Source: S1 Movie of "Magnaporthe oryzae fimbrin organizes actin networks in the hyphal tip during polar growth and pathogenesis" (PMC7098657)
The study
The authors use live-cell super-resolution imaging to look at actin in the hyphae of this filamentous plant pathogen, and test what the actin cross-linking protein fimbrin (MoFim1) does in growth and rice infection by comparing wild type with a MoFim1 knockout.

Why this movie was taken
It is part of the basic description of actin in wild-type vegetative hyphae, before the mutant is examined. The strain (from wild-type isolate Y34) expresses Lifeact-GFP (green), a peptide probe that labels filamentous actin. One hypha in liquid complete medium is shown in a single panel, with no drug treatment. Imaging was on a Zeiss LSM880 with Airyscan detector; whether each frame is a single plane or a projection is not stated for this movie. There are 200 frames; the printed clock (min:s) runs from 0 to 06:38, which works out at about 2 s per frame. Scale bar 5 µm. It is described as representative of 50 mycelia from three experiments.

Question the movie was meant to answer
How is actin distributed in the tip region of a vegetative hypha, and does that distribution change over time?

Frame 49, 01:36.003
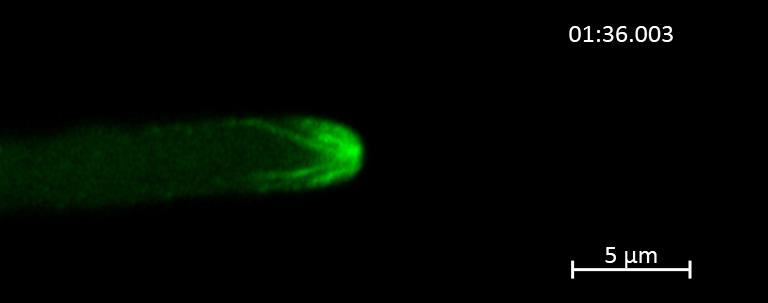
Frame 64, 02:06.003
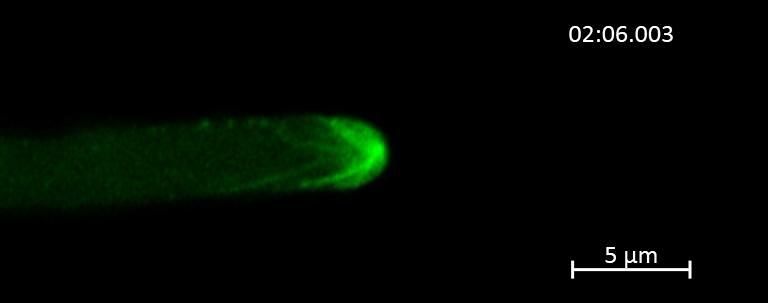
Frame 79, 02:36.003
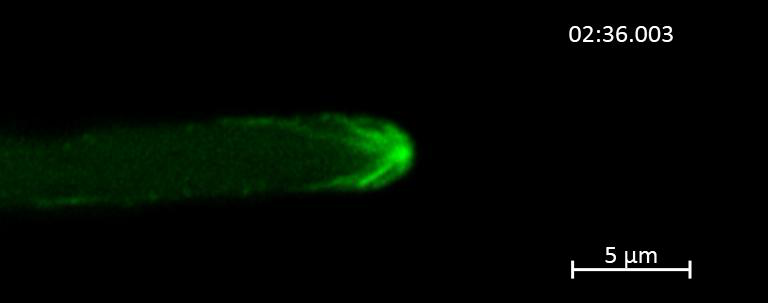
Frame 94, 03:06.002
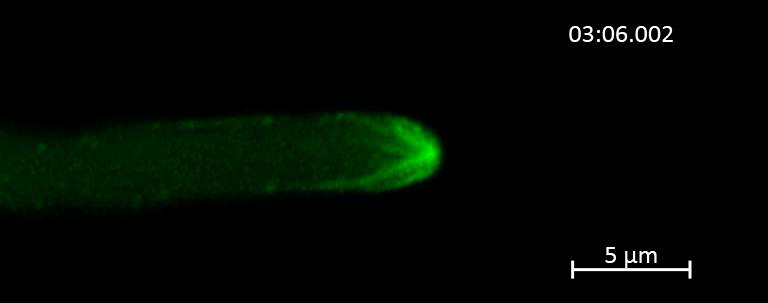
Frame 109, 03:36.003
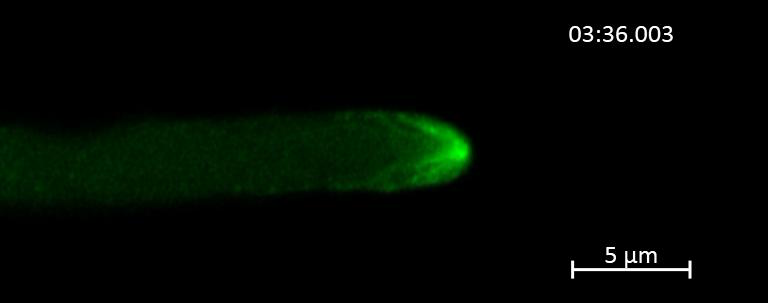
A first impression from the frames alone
An actin cable detaches from the apical array and travels rearward intact at uneven speed. Seen: a strand trailing from the array at 2:06 is separated from it by 2:10-2:12. At 2:26 and 2:36 a strand lies progressively farther back on the same flank, and it leaves view by about 2:56. The notes measured about 0.2, then 0.5, then 0.2 µm/s, all much faster than tip growth (about 0.04 µm/s), past puncta that stay put. Known: formin-built cables undergo retrograde flow while attached, and severed cable pieces move away from the tip in Aspergillus nidulans by an unknown mechanism (PMC12422587). Inference: once detached, growth at the apical end cannot push the strand, so its motion suggests a second force, such as cortical myosin gliding filaments or cytoplasmic streaming. The speed change would fit intermittent motor engagement. Treadmilling, or successive strands entering the focal plane, are the main alternatives.

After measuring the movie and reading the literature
Actin strand leaves tip array, moves rearward
In a growing rice blast hypha an actin strand separates in view from the bundle at the tip and shifts about eleven micrometres backward along one side of the cell, much like the moving cable fragments called "actin worms" already described in another mould; what moves it was not tested.

What was not testable comes first: no z-stack, internal bleach mark, flow tracer or motor perturbation exists for this event, so severing, sliding and the driving force remain inference.

What is seen is solid. In this wild-type Magnaporthe hypha a strand on the lower flank is joined to the apical actin array at 2:06-2:08, shows a gap at about 2:10 and is separate by 2:12. A kymograph along that flank gives one unbroken diagonal of about 11 µm. The brightest part moves at 0.17, then 0.45, then 0.16 µm/s, while the tip grows at 0.038 µm/s. Puncta and interior texture do not shift rearward, so it is not stage drift.

Several measurements limit the claim. Visible length ranges from about 56 to 114 pixels and the rear end once advances 58 pixels in a single interval, so 'intact' is not shown. Cross-correlation of the strand gives mixed shifts, several near zero or forward, during the fast phase. It is a poor meter for a straight strand on a fixed wall, but it does not confirm the burst. Some late brightness marks do not move rearward. The directional line scan gave no usable null. The bowed strand flattens on the cortex as the fast phase starts, once.

A second clear event occurs in another wild-type hypha (S4A), at about 0.14 µm/s with no sustained fast phase. The count is thus 2 of 4 fimbrin-carrying hyphae, with S4C and S7 suggestive; the single mutant hypha shows none clearly. This is too few to compare genotypes. FRAP and Myosin5 movies are uninformative.

The source paper does not describe release or rearward travel. Fig 2A prints one frame of it unmarked; Fig 3 does not plot it. Its S3 excerpt stops just before the gap, and the marked 'patch' also moves rearward.

The phenomenon is known in Aspergillus nidulans as 'actin worms', at about 0.4 µm/s, with mechanism unknown. What remains is a new species and continuity with the apical array before release in both clear events, where the earlier paper found such connections exceptional. The suggestion of intermittent motor engagement rests on one event and is speculative. I score this a new case of a known kind.

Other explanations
1. Treadmilling or unequal growth and loss at the two ends (about 0.14). FOR: ends do not keep step, length changes, near-zero internal shifts. A. nidulans cables elongate and shrink at 0.09-0.61 µm/s depending on probe and medium. AGAINST: the bowed part moves back; a formin-made cable would need the opposite polarity (argument; polarity not measured here).

2. Cable still attached out of plane, or an oblique cable passing through focus (about 0.14). FOR: rear-end jump at 73-74, unstated depth. AGAINST: smooth track over 11 µm; needs more than 10 µm of hidden cable.

3. Successive different strands entering focus (about 0.03). AGAINST: frame-to-frame overlap.

4. Stage drift or spliced frames (below 0.01): rejected.

Passive cytoplasmic flow is a rival for the force, not the event. No rearward shift was found, but membrane puncta are poor tracers and the interior signal is weak, so it is disfavoured, not excluded. Lifeact slows actin dynamics at high level and may make such strands longer-lived.

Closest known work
PMC12422587 (opened), A. nidulans 2025: nearest. Cable fragments ('actin worms') move mostly away from the tip at about 0.4 µm/s; treadmilling is argued against; mechanism called unknown. Same: Lifeact, cortical flank, release, direction, speed range. Different: species; their worms are tied to endocytic patches and thought distinct from Spitzenkörper cables, with an exceptional case (Fig 5) of a connected cable released from the tip. What is left as new: the species, and visible continuity with the apical array before release in 2 of 2 clear events. A speed change within one run was not found in the passages read, but is itself n=1 here.

PMC4860496 (opened), A. nidulans 2016: cable elongation and shrinkage about 0.6 µm/s; Lifeact slows dynamics; no gliding of a free piece in the passages read.

PMC2605553 (abstract only): model of retrograde flow of attached formin-built cables in fission yeast; cable is attached.

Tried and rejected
Cross-correlation as a strand speed meter: rearward in several windows (-8, -13, -19 px at frames 67, 69, 70) but near zero or forward in others (+9 at 71, +2 at 68 and 76), so unreliable and not supportive of the fast phase. Rearward-versus-forward line scan: best forward scores equalled or beat rearward in S1 upper (7.79 v 7.21), S4A upper (5.02 v 4.03) and both S4C flanks; rearward led in S1 lower (9.18 v 8.63), S4A lower (5.74 v 2.61) and S4B (2.92 v 1.93; 3.17 v 2.02). All best rearward hits were at the slowest speed tested, near the array edge, so the scan is no usable null. The first version returned no numbers. S4A automatic fit of 0.09 µm/s includes points that jumped to the array; discarded. S6 bleaches the whole small field, so gives no moving mark. S10 Myosin5-GFP is diffuse at 15 s per frame.

